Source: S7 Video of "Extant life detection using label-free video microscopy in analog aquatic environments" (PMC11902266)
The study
The authors use a field-ready digital holographic microscope to image untreated water, brine and ice samples from extreme environments. They test whether active motion, shape and optical properties can serve as signs of living microbes, and whether stimuli such as heat or nutrients change motility.

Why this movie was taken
It is one of a series in which water from a hot saline spring at the Salton Sea, California (39ºC at the source, pH 6.9, 3.4% NaCl) was recorded at several temperatures; here the sample was heated to 25ºC. It is a natural mixed community, with no stain or label. The image is a single grey-scale panel reconstructed from holograms (405 nm laser), probably in amplitude, though the caption does not say. In amplitude images, chlorophyll-containing cells look dark and many minerals look bright. Objects may drift with fluid flow or jiggle by Brownian motion as well as swim. Scale bar 25 µm. The number at top left appears to be a frame count (0 to 99); the system records at up to 15 frames per second, but the interval for this file is not stated.

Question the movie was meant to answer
At 25ºC, do any objects in the sample move actively, as distinct from drift or Brownian motion, and if so which ones and how?

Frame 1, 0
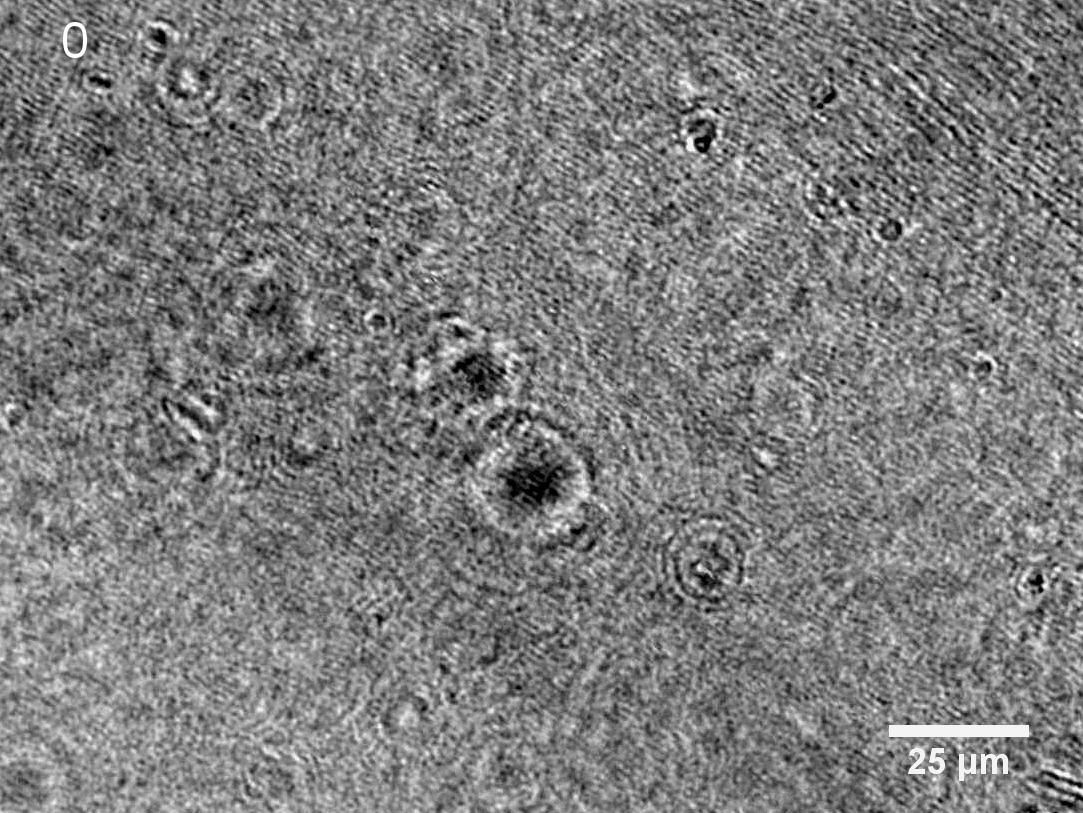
The sample is a mixed microbial community from a warm, roughly seawater-salty spring, suspended in its own water alongside mineral grains. Such springs can hold bacteria and archaea a micrometre or so across, plus larger algae and other protists. Swimmers are driven by bacterial flagella, archaeal archaella or eukaryotic flagella and cilia, generally too thin to see here, so motility must be inferred from the path of the cell body. The experiment asks whether any cells spend energy on swimming at 25ºC, well below the 39ºC of their source. A swimmer should hold or change course independently of its neighbours, whereas flow carries nearby particles together and Brownian motion gives small, random steps.

Two bodies near the centre stand out, each with a dark core about 10 µm across; the larger has a bright surround roughly 20 µm wide. Their size and darkness would suit pigmented, single-celled algae, but defocus also creates dark centres and halos, so neither their identity nor true size is settled. Around them lie compact particles a few micrometres wide, which could be small cells, cell clusters or minerals; ringed ones probably sit at other depths. A single frame cannot reveal which, if any, are swimming.

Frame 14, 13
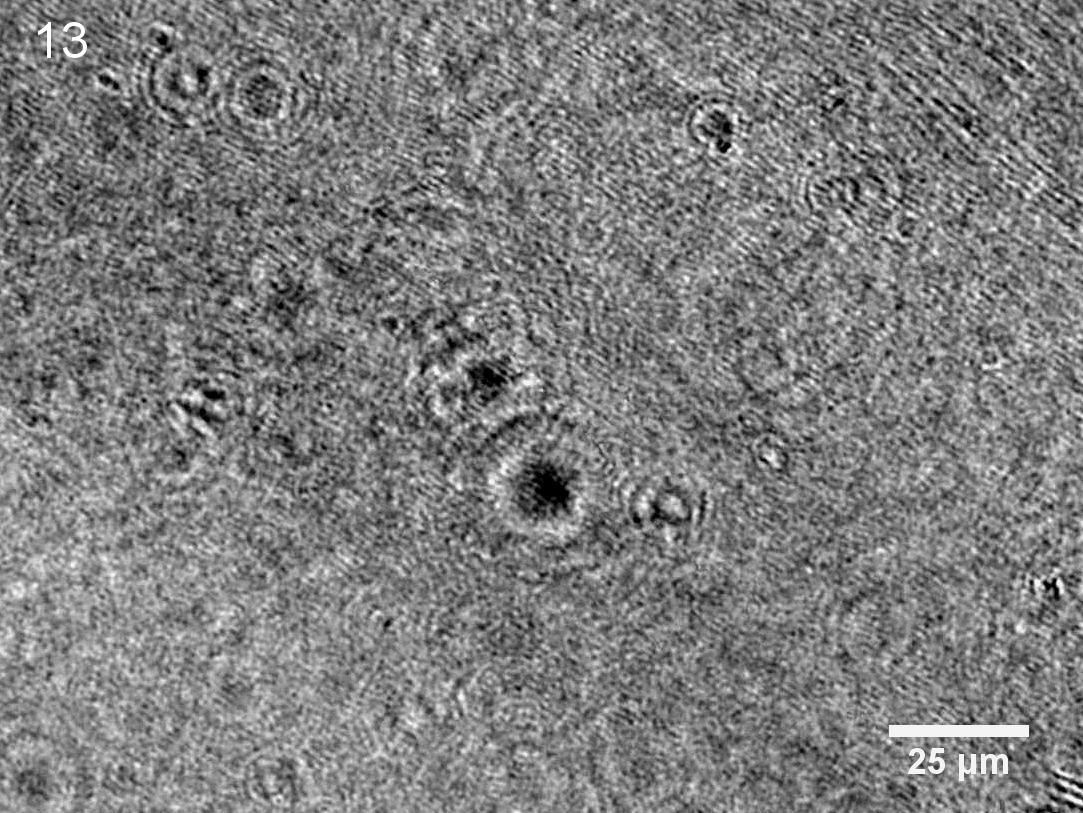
A cell on the far side of the larger dark body from its companion is very probably swimming under its own power at 25ºC. The cell first moves away for about 9 µm, slows, turns around count 6, then heads back about 20 µm on a slightly different line, ending about 23 µm from the larger dark body's centre in projection. Its neighbours, including both dark bodies, shift only about 1 to 3 µm, mostly in a common direction, so weak flow explains them but not this turn. Brownian steps would not sum to such a sustained run in a body this size.

The spacing of the cell's rings stays nearly constant along the path, so it swims at roughly one depth and the slowing belongs mainly to the turn itself. What changes is the core inside the rings, which is lopsided and shifts its dark side, probably because an uneven or elongated body is changing orientation. The turn swings the course by roughly 155°, close to a reversal. That fits flagellar steering or reversal, but bacterium or small protist remains open. If each count is 1/15 s, the return averages roughly 40 µm/s, which both can reach. The dark bodies show no clear swimming yet.

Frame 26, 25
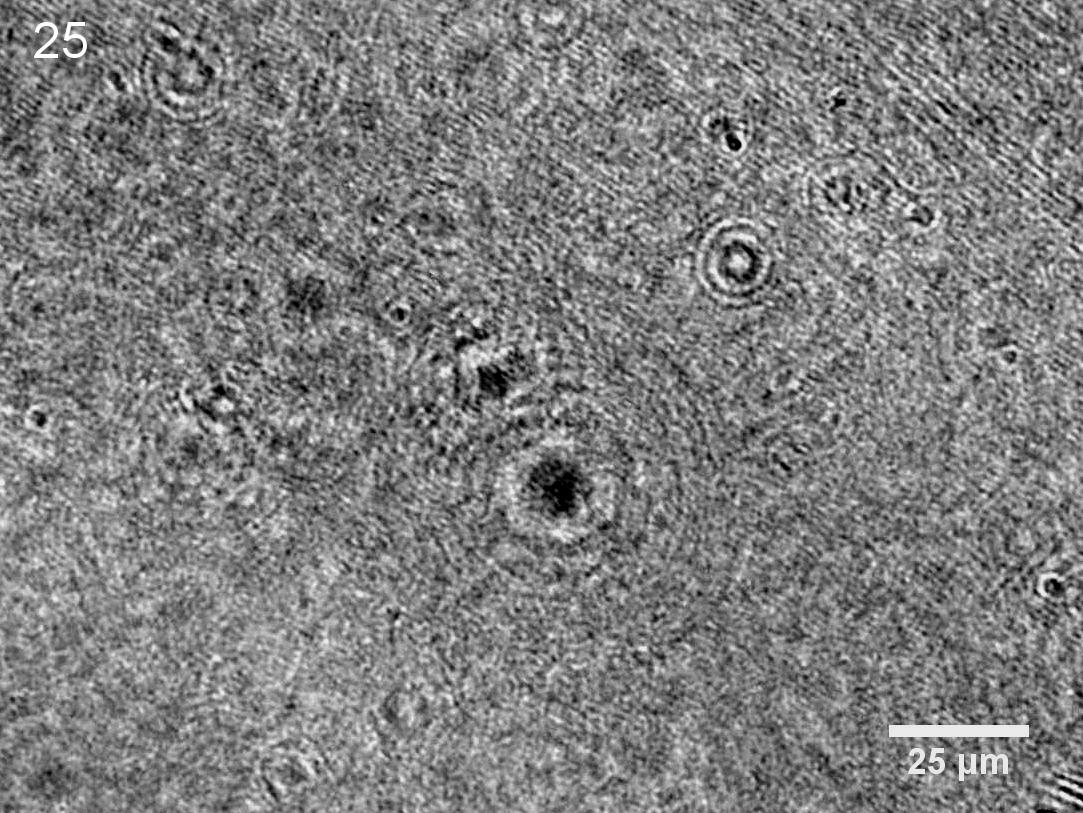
The cell that turned earlier is now in a long, sustained run past the larger dark body, which settles that it is swimming rather than drifting. It covers about 46 µm along a nearly straight path, with no stop or reversal, moving roughly 6 to 9 µm every two counts. Both dark bodies and a nearby compact particle shift only about 2 µm in a shared direction, so weak flow carries them; they still show no swimming.

If each count is 1/15 s, the cell averages nearly 60 µm/s, plausible for a fast flagellated bacterium or a small protist. Holding this course against drag takes continuous propulsion, probably by flagella too thin to see. Its core becomes a symmetrical bright centre, while the rings tighten only slightly, so the cell probably keeps a steadier orientation and stays near one depth. The measured sideways speed should therefore be close to its true speed. Although the rings hide the body's outline, even a 1 µm cell would diffuse only about a micrometre in this time.

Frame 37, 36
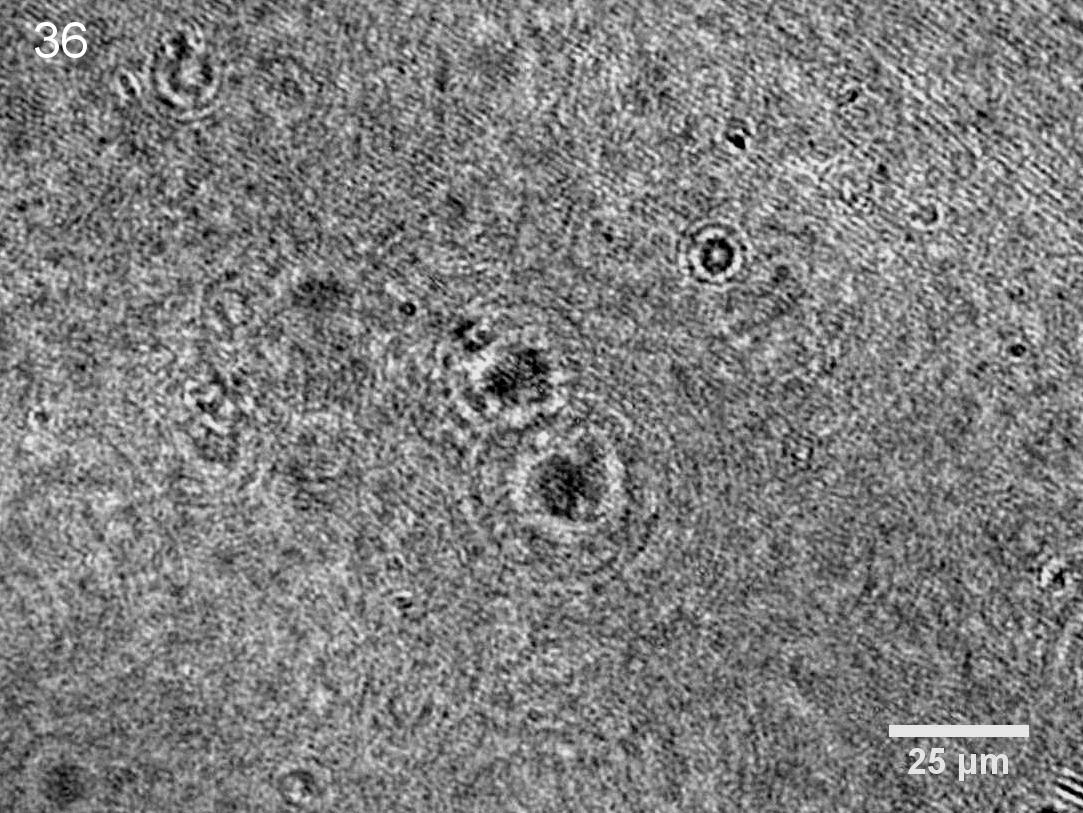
The swimming cell makes a second sharp turn, this time nearly reversing its course. It runs outward about 15 µm, slows around counts 29 to 30, then returns about 17 µm along a line only a few micrometres from its outward path. The return starts at about 5 µm per two counts and rises to 7. At 15 frames per second that averages roughly 45 µm/s, with the turn taking about 0.1 to 0.2 s. The dark bodies and other particles mostly shift 1 to 4 µm the other way, so flow did not turn the cell back.

Many marine bacteria run and reverse using a single flagellum (PMC12173485); a small flagellate could also turn sharply. The cell's rings hide whether the body backs up or swings around. From about count 28 they shrink steadily while rings around drifting particles do not, so the return is tilted in depth, toward the imaging plane, and the cell did not simply retrace its path. The turn happens about 11 µm from a compact particle in projection, which without its depth is not evidence of contact.

The smaller dark body's core and surround broaden, perhaps through rotation or overlapping holograms, with no clear swimming.

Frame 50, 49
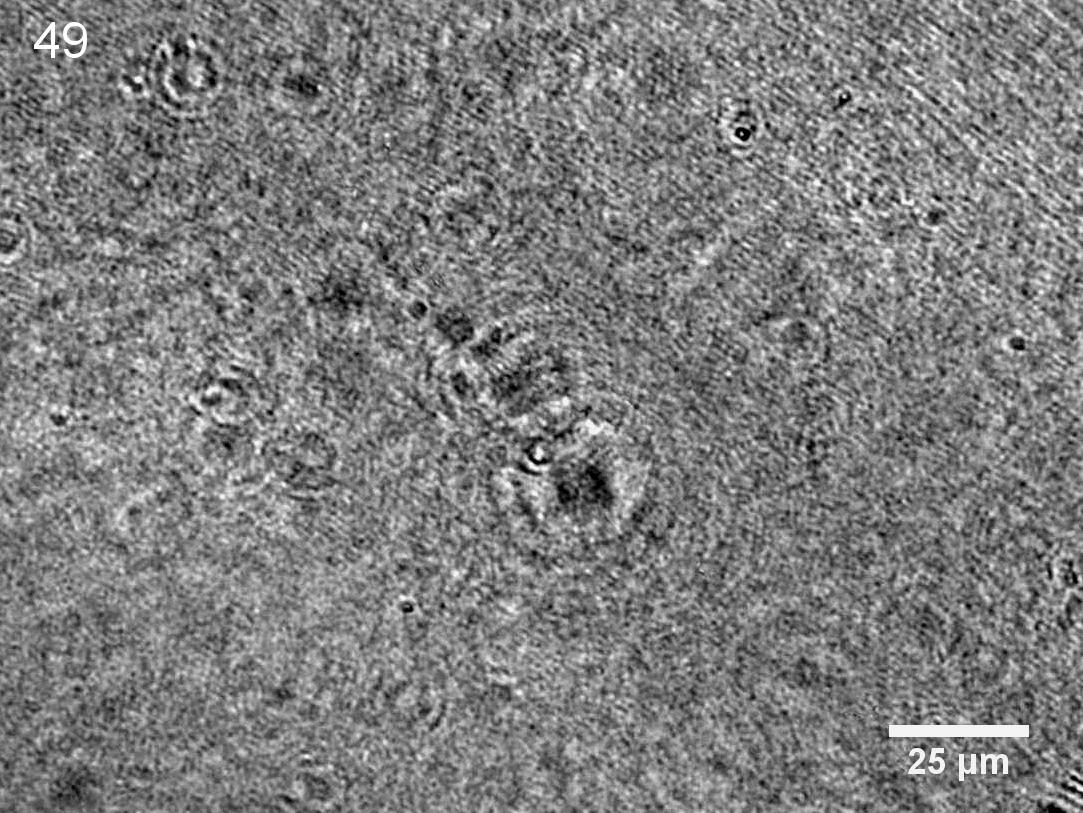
The swimming cell keeps propelling itself through the whole interval, covering about 48 µm along a curved path and ending about 10 µm from the larger dark body's centre in projection. Each two-count step is about 5 to 7 µm until count 42, then mostly 8 to 10 µm, so at 15 frames per second it averages roughly 56 µm/s. Its neighbours shift only about 1 to 3 µm.

The cell also veers by roughly 30° near count 42 without any visible pause, crossing in projection between the two dark bodies. It can therefore bend its course as well as reverse, perhaps by uneven flagellar thrust or a helical path. Its rings keep shrinking around a bright centre, while those of drifting particles hold their size, so the cell is swimming steadily toward the imaging plane, by roughly 1 µm per count. The larger body's broad, widely spaced rings suggest that it lies much farther from that plane, probably by 100 µm or more. The cell's pass close beside it is therefore probably an overlap in projection, not an encounter or attraction.

The smaller body's core becomes fainter and striped, but overlapping holograms could cause this, so neither contact nor swimming is shown.

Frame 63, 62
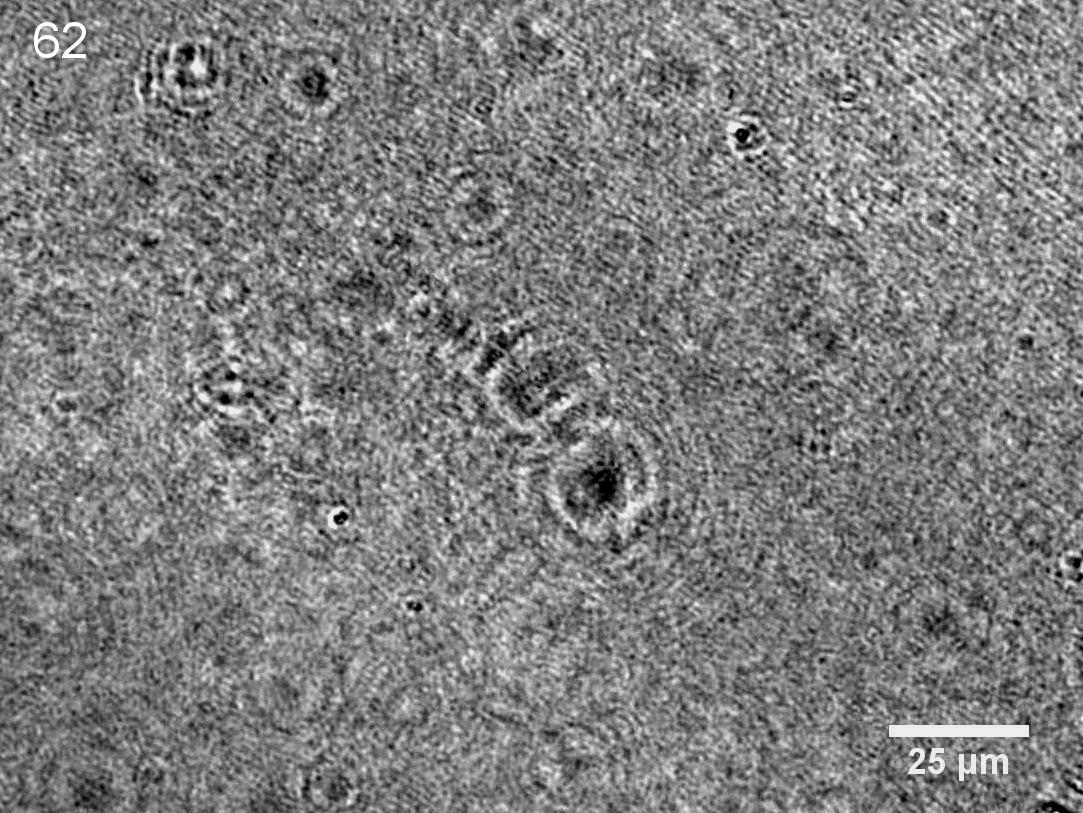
The swimming cell leaves the larger dark body's side in projection, travels about 40 µm in a smooth arc and passes through the imaging plane. It first heads obliquely away, then bends by roughly 50° between counts 51 and 58 without stopping. Its steps lengthen from about 5 µm to 6 to 7 µm per two counts, so at 15 frames per second it averages about 46 µm/s. The dark bodies and a nearby particle shift only 1 to 3 µm, mostly the opposite way. The cell therefore swims against the weak drift, steering this time by gradual bending rather than reversal, perhaps through uneven flagellar thrust.

Its rings shrink until they nearly vanish around counts 57 to 61, and its centre switches from bright inside a dark ring to dark inside a bright rim. A mostly transparent body shows that switch when it crosses focus, so the cell is still moving through depth in the direction it took earlier. Near focus it measures roughly 3 to 4 µm by 2 µm, though diffraction still blurs it. The apparent long axis jumps between counts and often lies across the path, which could mean wobble or leftover diffraction, so bacterium or small protist remains open.

The smaller body's stripes persist without the swimmer nearby, so that cell's hologram alone cannot explain them.

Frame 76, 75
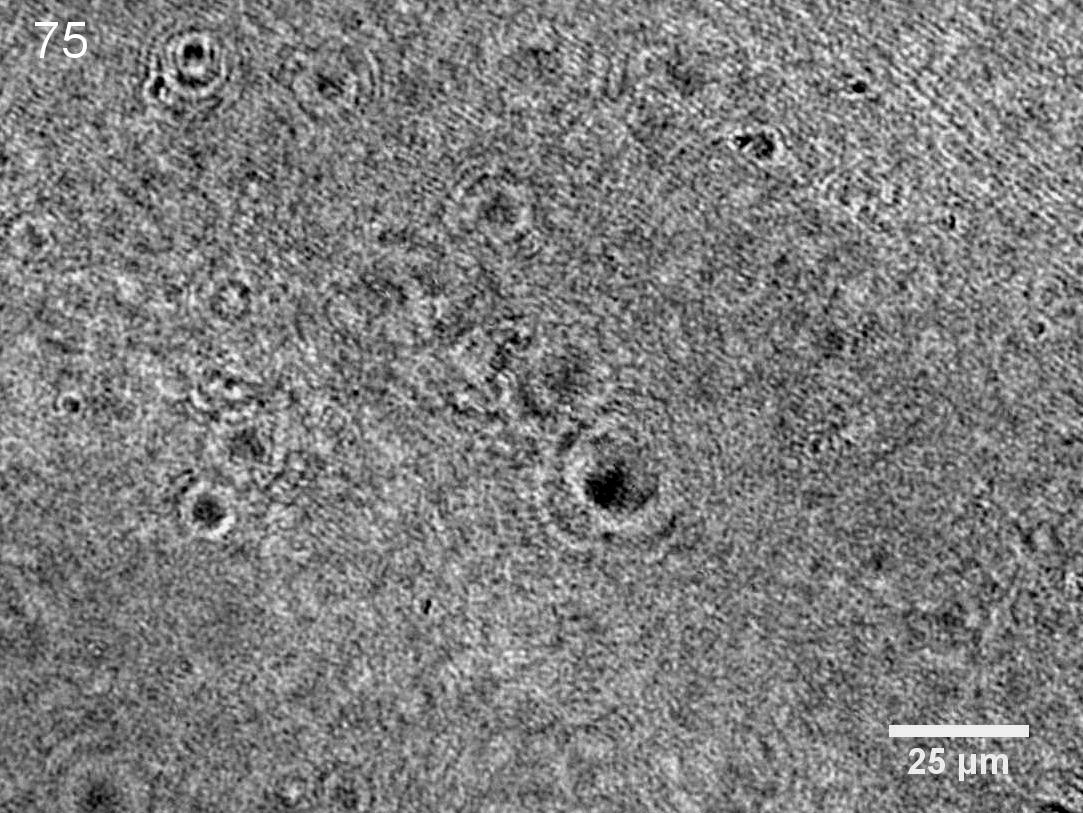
The swimming cell is turning into depth, so less of its propulsion shows as sideways travel. It moves about 24 µm farther from the larger dark body, at first about 7 µm per two counts, but only about 2 to 3 µm after count 69. At 15 frames per second, that is a fall from about 50 µm/s to nearly 17 µm/s in projection. Over the same counts its image grows from a small oval at count 64 to a broad dark core, and its bright ring widens from about 2 to over 4 µm in radius. Rings around drifting particles keep their size, so the cell, not the water, is moving in depth. Ring spacing suggests about 3 µm of depth per count. Added to the sideways motion, this gives roughly 50 µm/s, so the cell probably hardly slows at all. It keeps going away from the imaging plane it has just crossed.

The oval's long axis at count 64 tilts differently from the spot at count 62, compatible with a wobbling body.

Both dark bodies and other particles drift about 1 to 4 µm the opposite way, so neither dark body shows swimming. The smaller one's stripes fade while the larger one's core darkens, pointing to changing orientation or interference.

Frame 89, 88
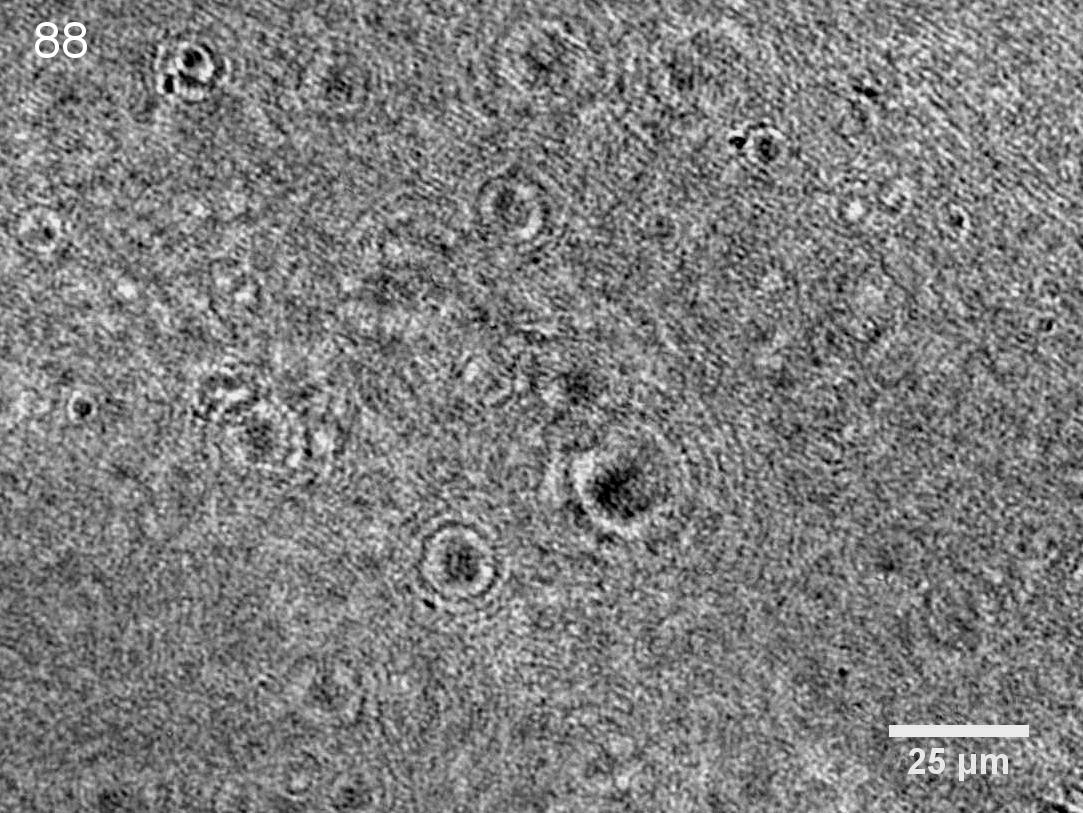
The swimming cell reverses its sideways course a third time and heads back toward the larger dark body, cutting the projected distance from about 72 to 31 µm. It restarts slowly, about 4 µm over the first two counts, then mostly covers 6 to 9 µm per two counts. At 15 frames per second the whole run of about 46 µm averages 53 µm/s. The dark bodies and nearby particles shift only 1 to 3 µm, so drift, though now roughly in the same direction, cannot carry it.

This is not a true reversal in three dimensions. The cell's rings keep widening until about count 82, so it continues the same way in depth, by nearly 3 µm per count, while its sideways direction flips. Combining the two gives a turn of roughly 70°, well short of the near-reversals at counts 6 and 29 to 30. Its speed through the turn is probably nearly constant. Some marine bacteria alternate reversals with smaller flicks (PMC4659942), but a flagellate could also make both kinds of turn. After about count 83 the rings hold their size, so the cell levels out, and its path bends gradually by roughly 30° without stopping, probably through uneven thrust. Its broad core and rings keep its shape and identity unresolved.

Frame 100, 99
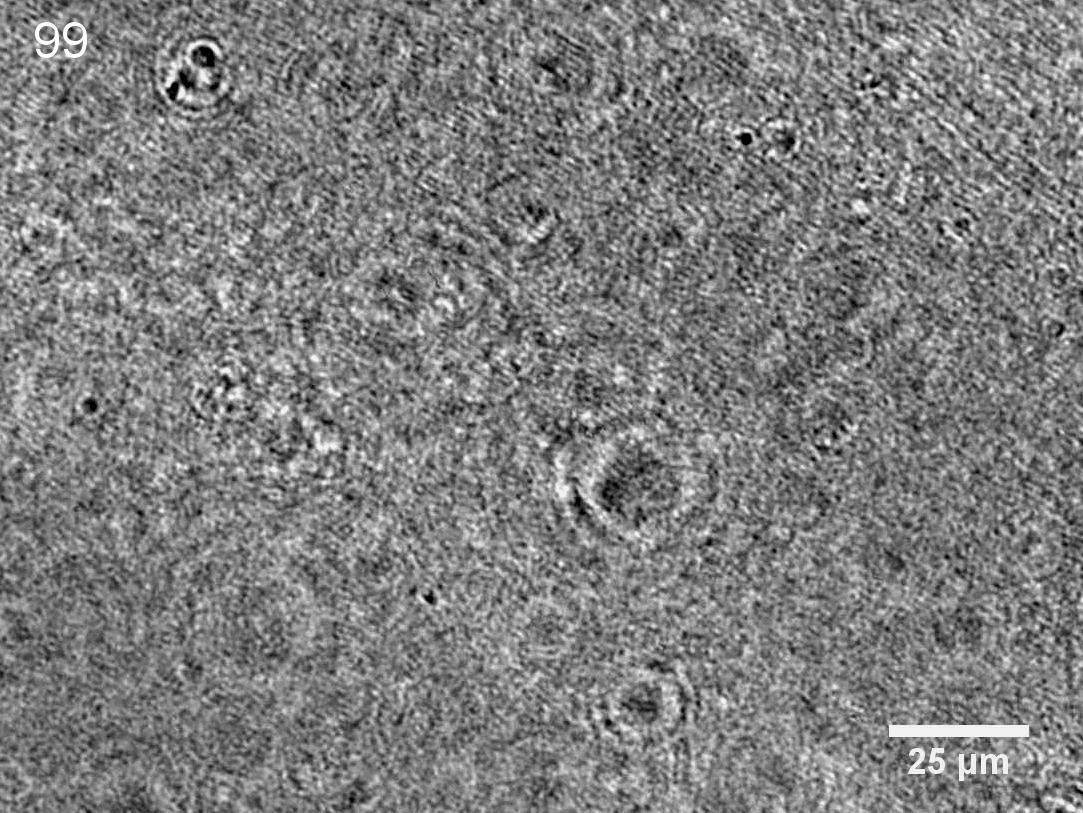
The swimming cell ends the movie still under propulsion, covering about 42 µm in 11 counts, or roughly 57 µm/s at 15 frames per second. Its course bends by about 20° by count 92, then stays nearly straight, with no reversal. Its ring spacing hardly changes, so it now swims at roughly one depth and this sideways speed is close to its true speed. The larger dark body and nearby particles shift only about 1 to 4 µm.

The cell passes the larger body at about 27 µm in projection and is moving away by the end, so nothing shows that its last return was aimed at that body. Its core moves off-centre within its rings at count 95 and then fades, probably through body wobble or a change of orientation.

The larger body's core becomes lopsided and pales, perhaps because it turns or overlaps another hologram. Rings around the ringed particle group near the field's edge keep their size, which argues against shared drift in depth. The body shows no swimming.

At 25ºC, then, one cell clearly swims in three dimensions, with runs, two near-reversals, a smaller sharp turn and gradual bends. Whether it is a bacterium or a flagellate, and how temperature affects it, this movie cannot say.

